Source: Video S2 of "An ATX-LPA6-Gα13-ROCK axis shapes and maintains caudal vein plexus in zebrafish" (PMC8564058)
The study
The authors made zebrafish mutants of autotaxin (ATX), a secreted enzyme that produces the lipid lysophosphatidic acid (LPA), and of LPA receptors and a downstream G protein. They also used inhibitors, and tested what this signalling does in embryonic vessels, especially the caudal vein plexus in the tail region. Zebrafish have two ATX genes, atxa and atxb.

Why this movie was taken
It is part of the first description of the atxb mutant, to be compared with wild type (Video S1). One whole living atxb−/− (ATXb knockout) embryo is filmed from the side at around 36 hours post fertilization. It is a single panel in transmitted light, with no fluorescent marker; blood cells are followed by their own movement. The file has 282 frames. No clock or scale bar is visible, and the frame interval is not stated.

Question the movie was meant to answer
How do blood cells move through the vessels of an embryo lacking ATXb, and where along the body do they travel?

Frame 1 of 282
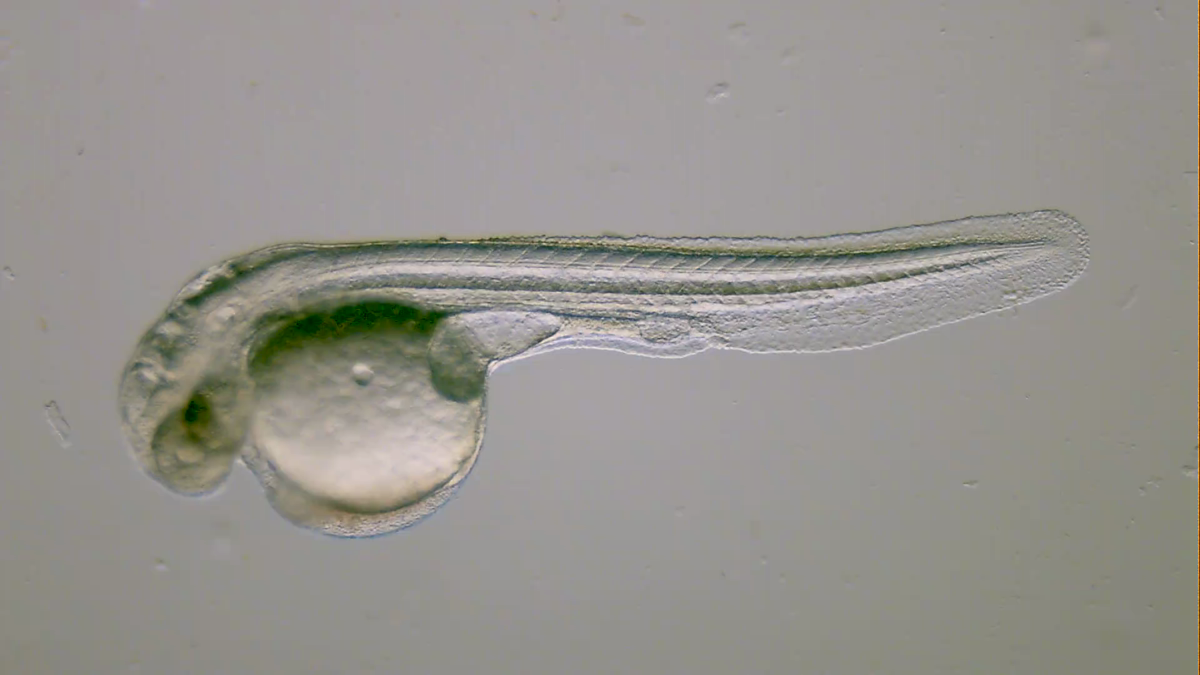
The embryo at this stage runs on a simple single-loop circulation. The heart, tucked between head and yolk, drives blood through the arch arteries into the dorsal aorta beneath the notochord. In the tail the flow turns back through the caudal vein plexus, enters the posterior cardinal vein, then crosses the yolk in the broad common cardinal veins to the heart's inflow. Autotaxin, secreted outside cells, makes LPA, which acts through receptors and G proteins. The experiment asks whether losing ATXb alters the vessels enough to change where blood cells travel, with atxa still present as a possible backup.

The body plan is well established: the notochord and chevron-shaped somites run along a nearly straight trunk, the fin fold surrounds the tail, and the head still bends over the yolk, fitting roughly 36 hpf. The yolk extension narrows abruptly into a short wedge, which may be a defect or individual variation. A granular layer with a faint ruddy tint lines the lower yolk, probably red blood cells in the venous return. That is a normal route, so their presence alone does not show pooling. One still cannot reveal flow, and the tail plexus is not resolved clearly enough to judge its structure.

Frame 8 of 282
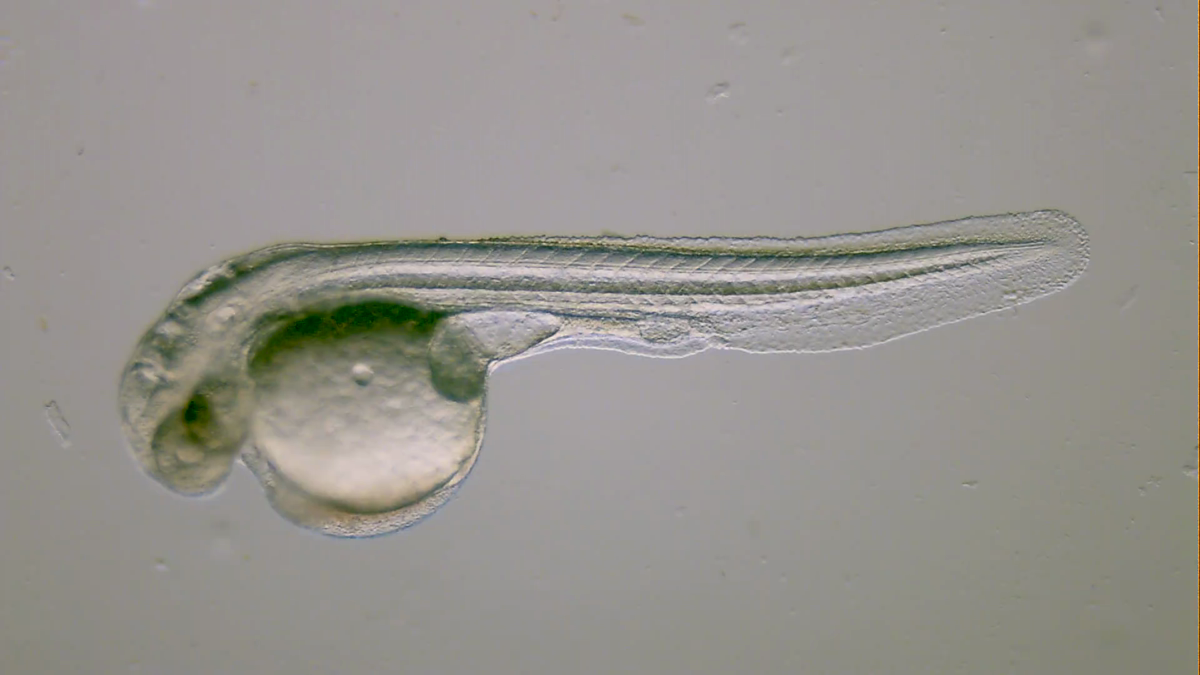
Blood is already circulating through the trunk and tail while the embryo holds still. The heart, squeezed between head and yolk, moves through part of one contraction. Red cells run tailward in the dorsal aorta beneath the notochord. In the tail just behind the vent they come back toward the head more slowly, through a broad venous channel where the caudal vein plexus should lie. Notochord and fin fold beside these vessels stay still, and the two flows run opposite ways, so this is traffic and not flicker or body movement.

The tinted granular layer under the yolk behaves differently. Its grains keep their places, so the cells there are packed and nearly at rest even though blood is moving elsewhere. The trunk does not twitch, probably because the embryo is anaesthetised. A single aorta-to-vein loop is therefore working in this embryo, presumably without ATXb, although this short interval says nothing yet about how complete or efficient it is.

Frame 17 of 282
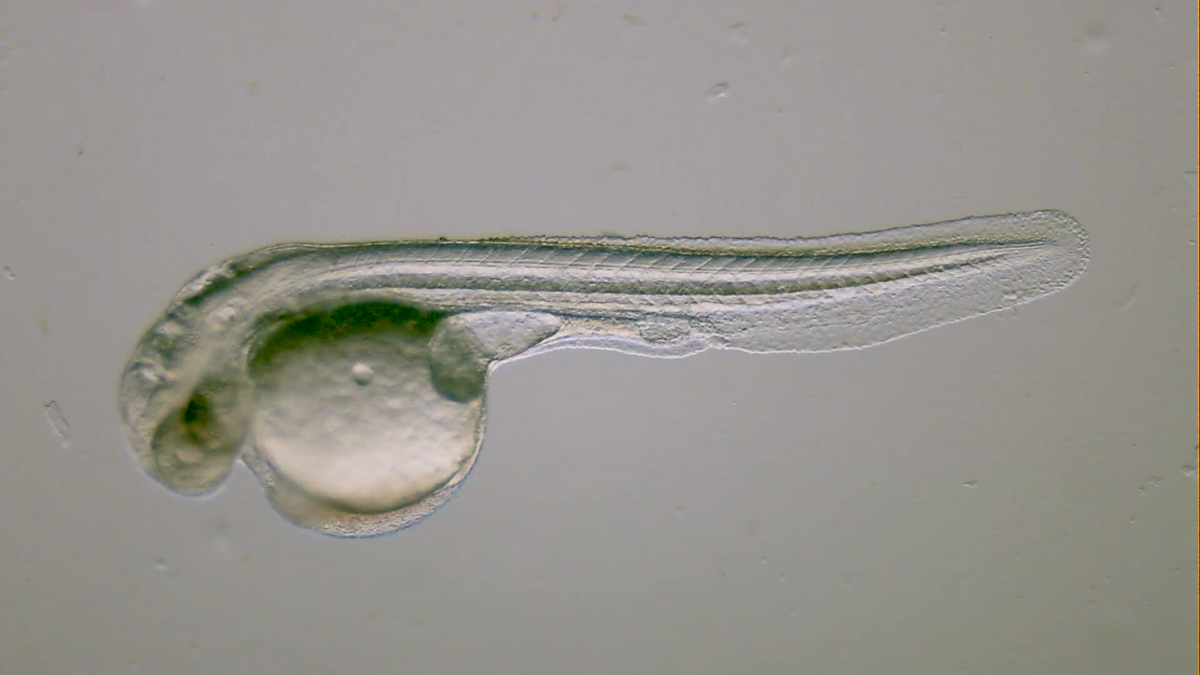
The dorsal aorta keeps delivering red cells to the tail. A dark cell or small cluster above the rear of the yolk moves tailward by about 3% of the embryo's length in these nine frames. Below it, cells in the posterior cardinal vein travel the other way, toward the head. The loop therefore carries cells down the trunk and back, as normal anatomy predicts.

Cells behind the vent also head back toward the trunk, but at roughly a quarter to a third of the aortic speed. Slow flow is expected where a stream enters a wider bed, because the same volume per second is spread over a larger cross-section. It also gives plasma and vessel wall more time in contact. Under the yolk the packed cells only shift slightly to and fro without leaving their places. The contrast suggests a bottleneck, or a slack backwater, between the trunk veins and the heart, with blood moving freely upstream of it.

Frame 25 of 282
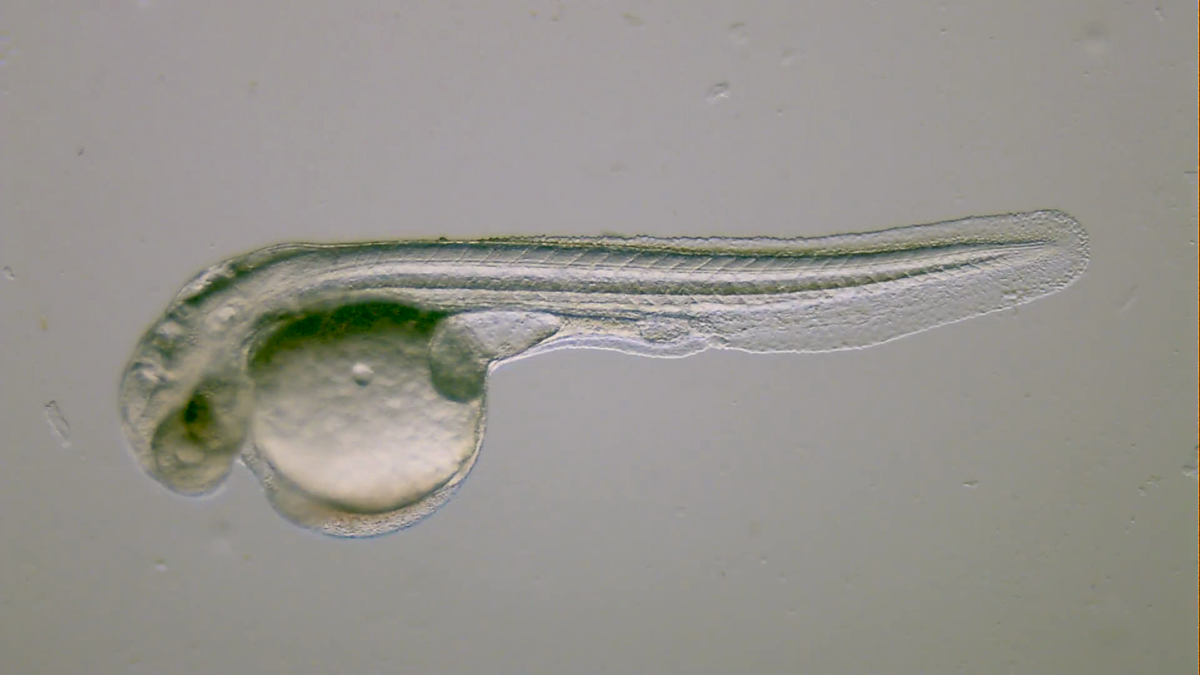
The heart completes a beat near frame 20, and the packed red cells under the yolk rock slightly with the beat before returning almost to where they were. The pressure pulse therefore reaches this pool, which shows that it connects mechanically with the inflow, but a beat does not clear it. The tint that seems to strengthen and fade there is this rocking, added to image noise.

In the trunk, cells in the posterior cardinal vein pass headward behind the short yolk extension at nearly the speed of aortic cells going the opposite way. In the tail channel they creep in the same headward direction. Tail blood is therefore returned, neither bypassed nor stalled. It probably slows only on reaching the yolk, where the common cardinal veins should spread it over a broad, shallow bed on the way to the heart.

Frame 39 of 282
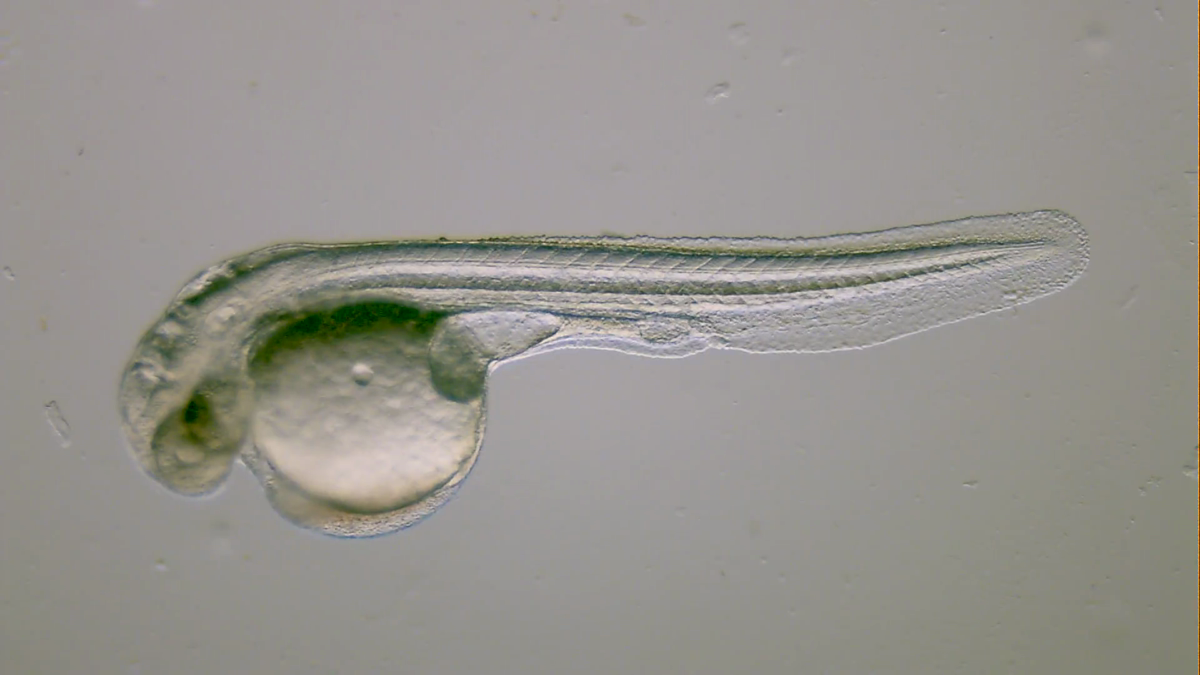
The circulation runs through about one heartbeat in these fourteen frames, with a contraction near frame 35. During it, aortic cells advance tailward by about 4% of the embryo's length, and cells in the posterior cardinal vein come headward by nearly as much. Cells in the tail channel cover only about 1%. The large difference fits a stream that leaves the narrow aorta, spreads through a wide venous space, then gathers again into the trunk vein.

The granular layer under the yolk keeps its extent, and its cells rock with the beat without being carried off. Inflow and outflow there may balance through deeper or neighbouring channels that this view does not resolve, while the visible cells sit outside the main stream. The paler space in front, probably the pericardial cavity, does not change, as expected because oedema builds over hours.

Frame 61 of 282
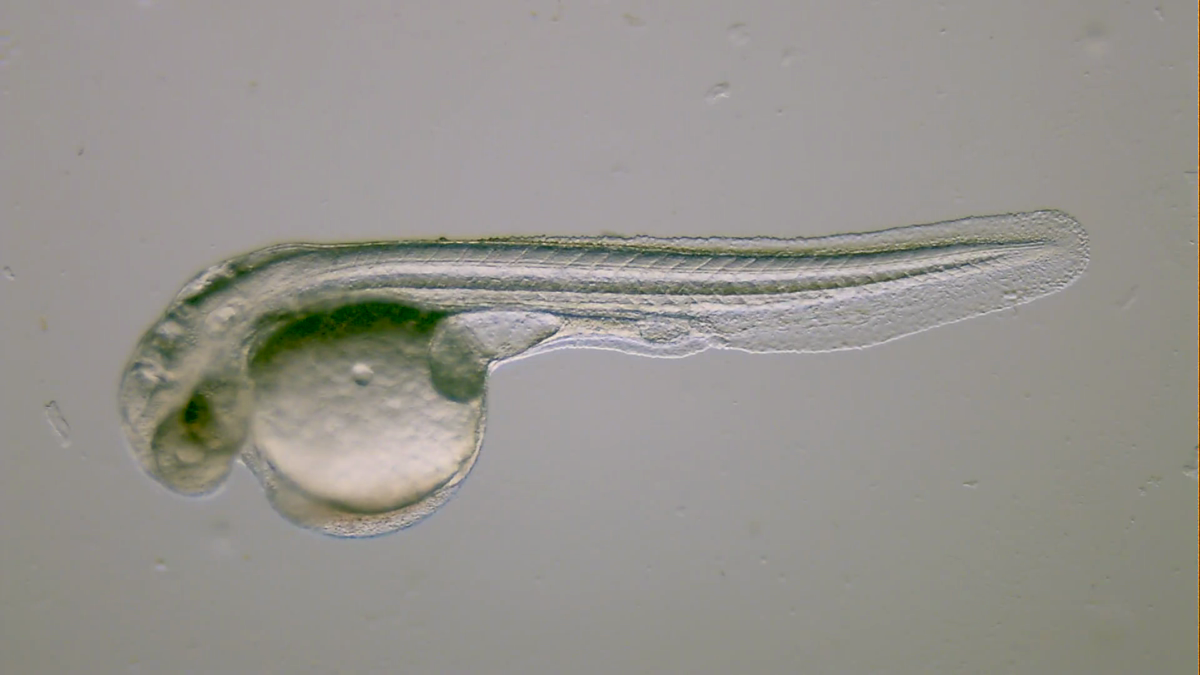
The tail circulation keeps its loop over about one and a half heartbeats. A dark aortic cell above the yolk extension travels tailward by about 7% of the embryo's length, while a pale one in the posterior cardinal vein returns headward by about 5% behind the extension. The steady opposing tracks show that the two trunk vessels carry separate streams and do not share one.

In the tail, cells turn from aorta to vein roughly a third of the way from the vent to the fin tip, and none can be seen moving farther back. Turning points move with age and vary between embryos, so this position alone does not prove a defect. It does mean that the rear tail receives no visible red cells. Under the yolk the packed cells stay in place through both contractions, so the pool persists while blood circulates.

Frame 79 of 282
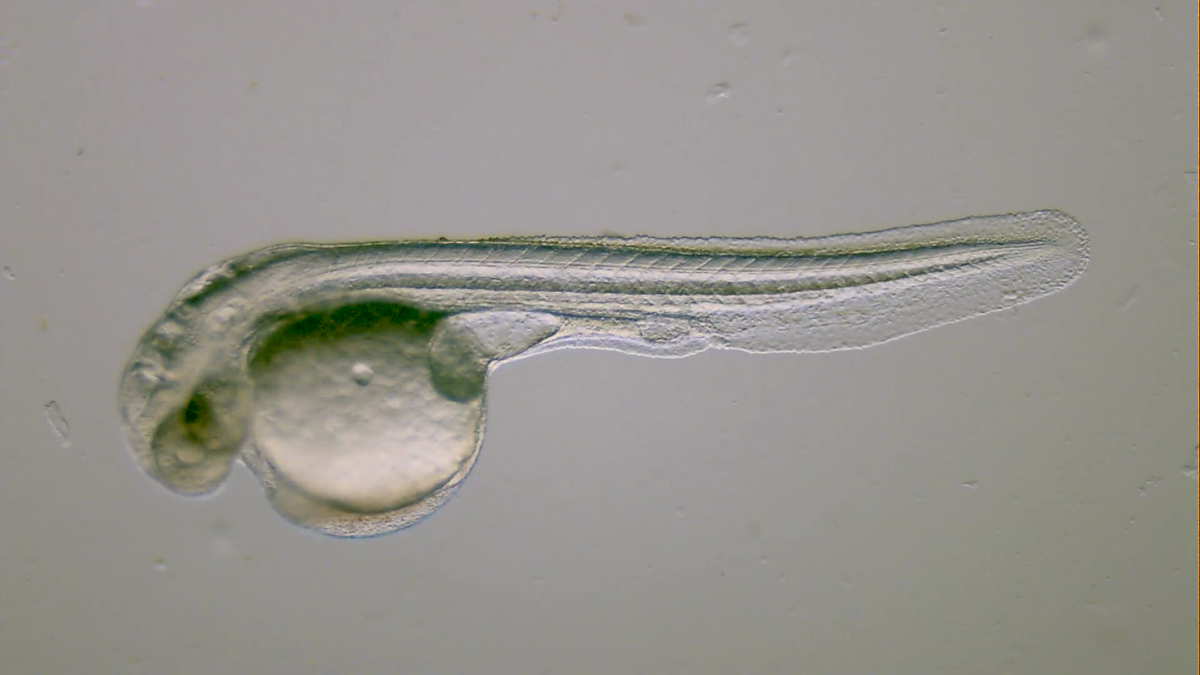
Red cells round the bend from aorta to vein and start back toward the head. Just beyond the turn, a dark cluster moves headward and downward into the wide tail channel at about one percent of body length per beat. Aortic cells keep arriving above it. The turn is therefore an open connection that blood is crossing, and no cells collect there.

Loss of ATXb would be expected to act over hours by altering how the vessels form, so vessel layout should stay fixed within this film while blood and heart move, and that is what happens. The heart beats at the start and end of the interval. The pool under the yolk is rocked by both contractions and otherwise holds its place. Plexus layout may thus record earlier LPA signalling, while the present stream shows which parts of that layout have become perfused.

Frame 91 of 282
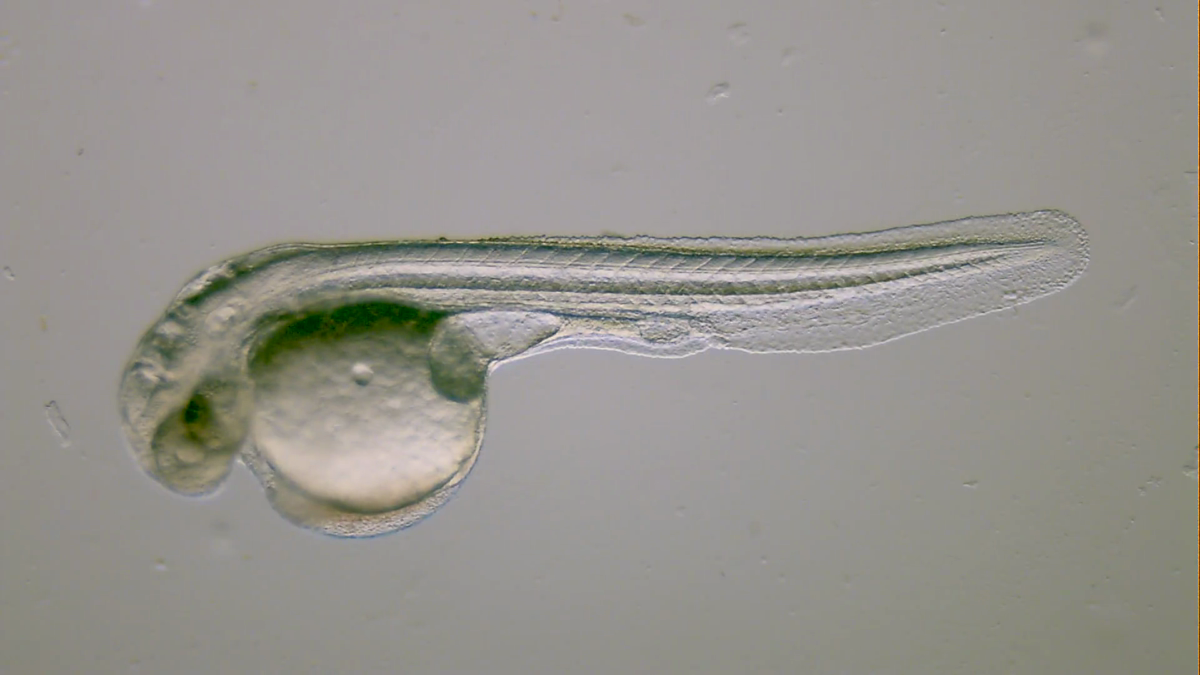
The loop continues through about one heartbeat. A dark aortic cell passes above the hindgut toward the vent, covering more than 5% of the embryo's length, while pale cells in the posterior cardinal vein just below come the other way at about a third of that speed. At the heart's inlet the contrast stays altered for about a beat before returning. This is probably a clump of red cells lingering in the narrow entrance, and it suggests that passage from the yolk to the heart is irregular.

Most of the stationary cells lie low and toward the front of the yolk, in the broad bed of the common cardinal veins, and thin to a rim behind. With trunk blood moving, their stillness now points to local slack flow and not to a stopped circulation. The short wedge of yolk extension and the oval body near the vent keep their shape, so they are established features of this embryo. One animal cannot tie them to ATXb loss.

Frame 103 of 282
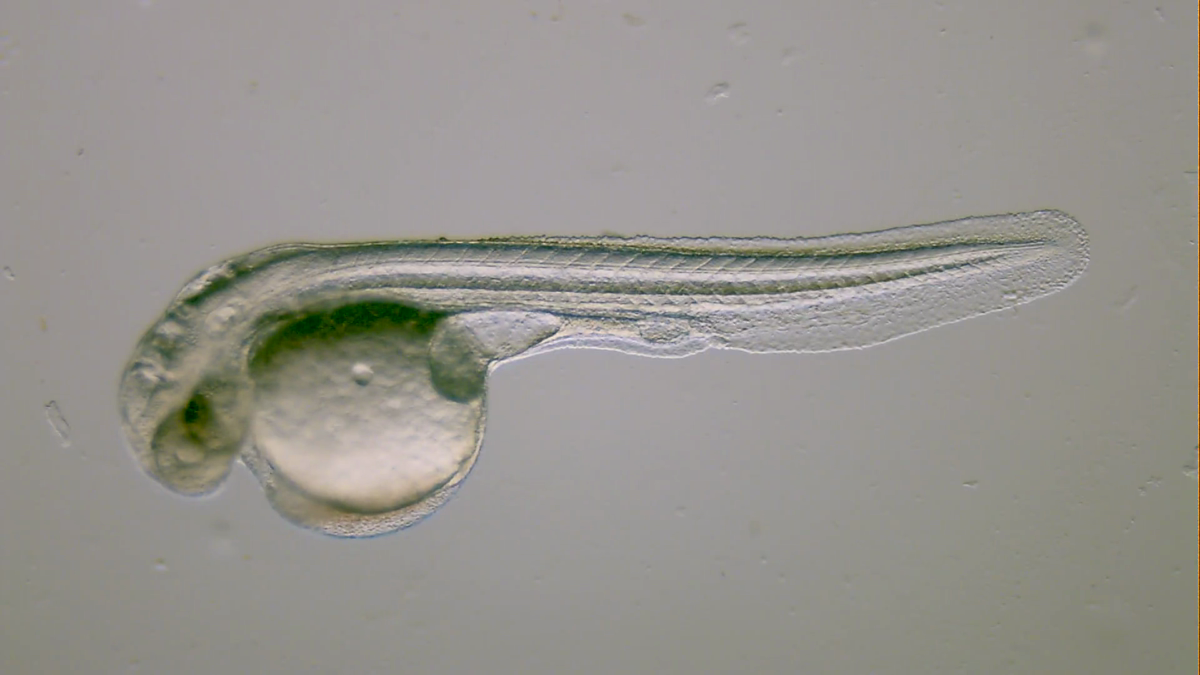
The trunk-tail junction is where the returning stream narrows. Red cells leave the wide tail channel just behind the vent, enter the posterior cardinal vein beneath the notochord and pick up speed toward the head. Fewer cells stand out in the aorta during these twelve frames, but the venous stream continues, so the supply has thinned for a moment at most.

The channel behind the vent is several times wider than the trunk vein and shows moving cells across nearly its whole depth, without stationary islands of tissue. In the presumed wild-type companion film, the same region is a mesh in which blood runs around several still islands. A single undivided space fits a plexus that failed to split into separate vessels, or whose branches fused. Transmitted light shows where cells move but not the endothelium, so slender strands within the space could still be missed.

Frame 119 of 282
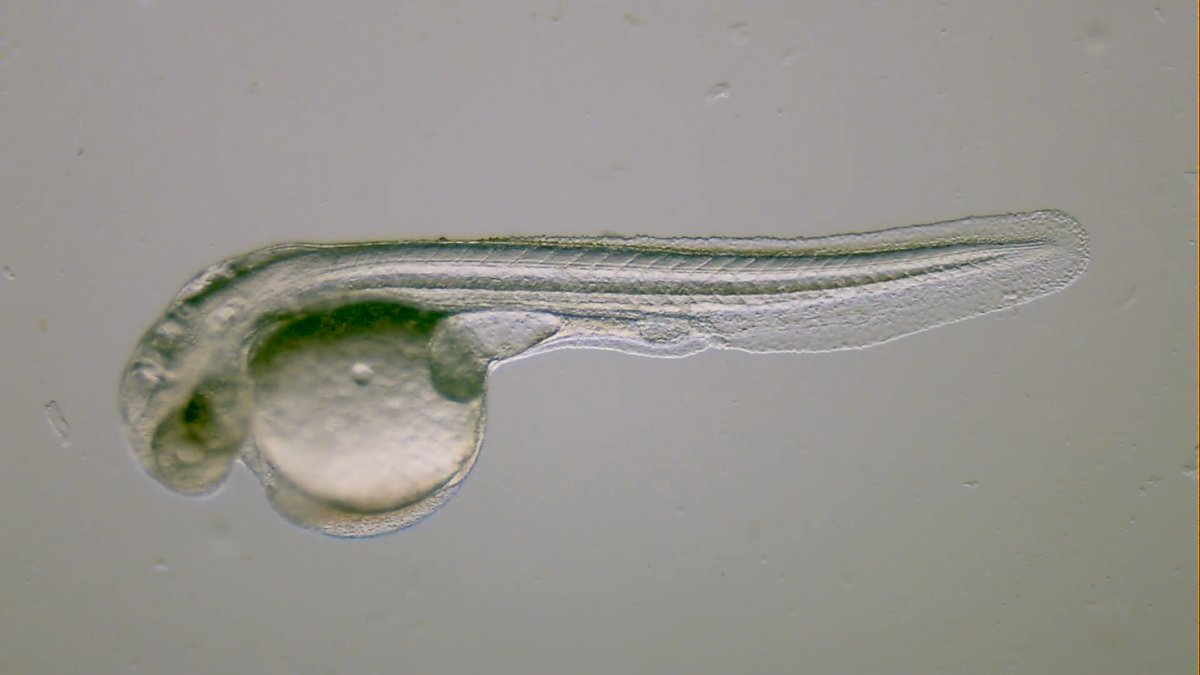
Red cells keep moving around the loop, slowest where the tail channel approaches the vent. There a dark cluster edges headward by only about 1% of the embryo's length in a little more than one heartbeat. Aortic cells above the rear of the yolk travel about two and a half times as far. Shear on the vessel wall falls with speed and with vessel width, so endothelial cells in this wide channel probably feel much less flow than those in the aorta.

That matters for vessel shape. In other zebrafish embryos, flow promotes tissue pillars that split the plexus into separate channels, and slowing the heart leaves a smaller plexus without pillars (PMC6026200). A broad, sluggish channel could therefore result from weak flow as well as from missing LPA signals. Under the yolk, individual grains can be matched from beat to beat, which confirms that the visible cells there are nearly at rest.

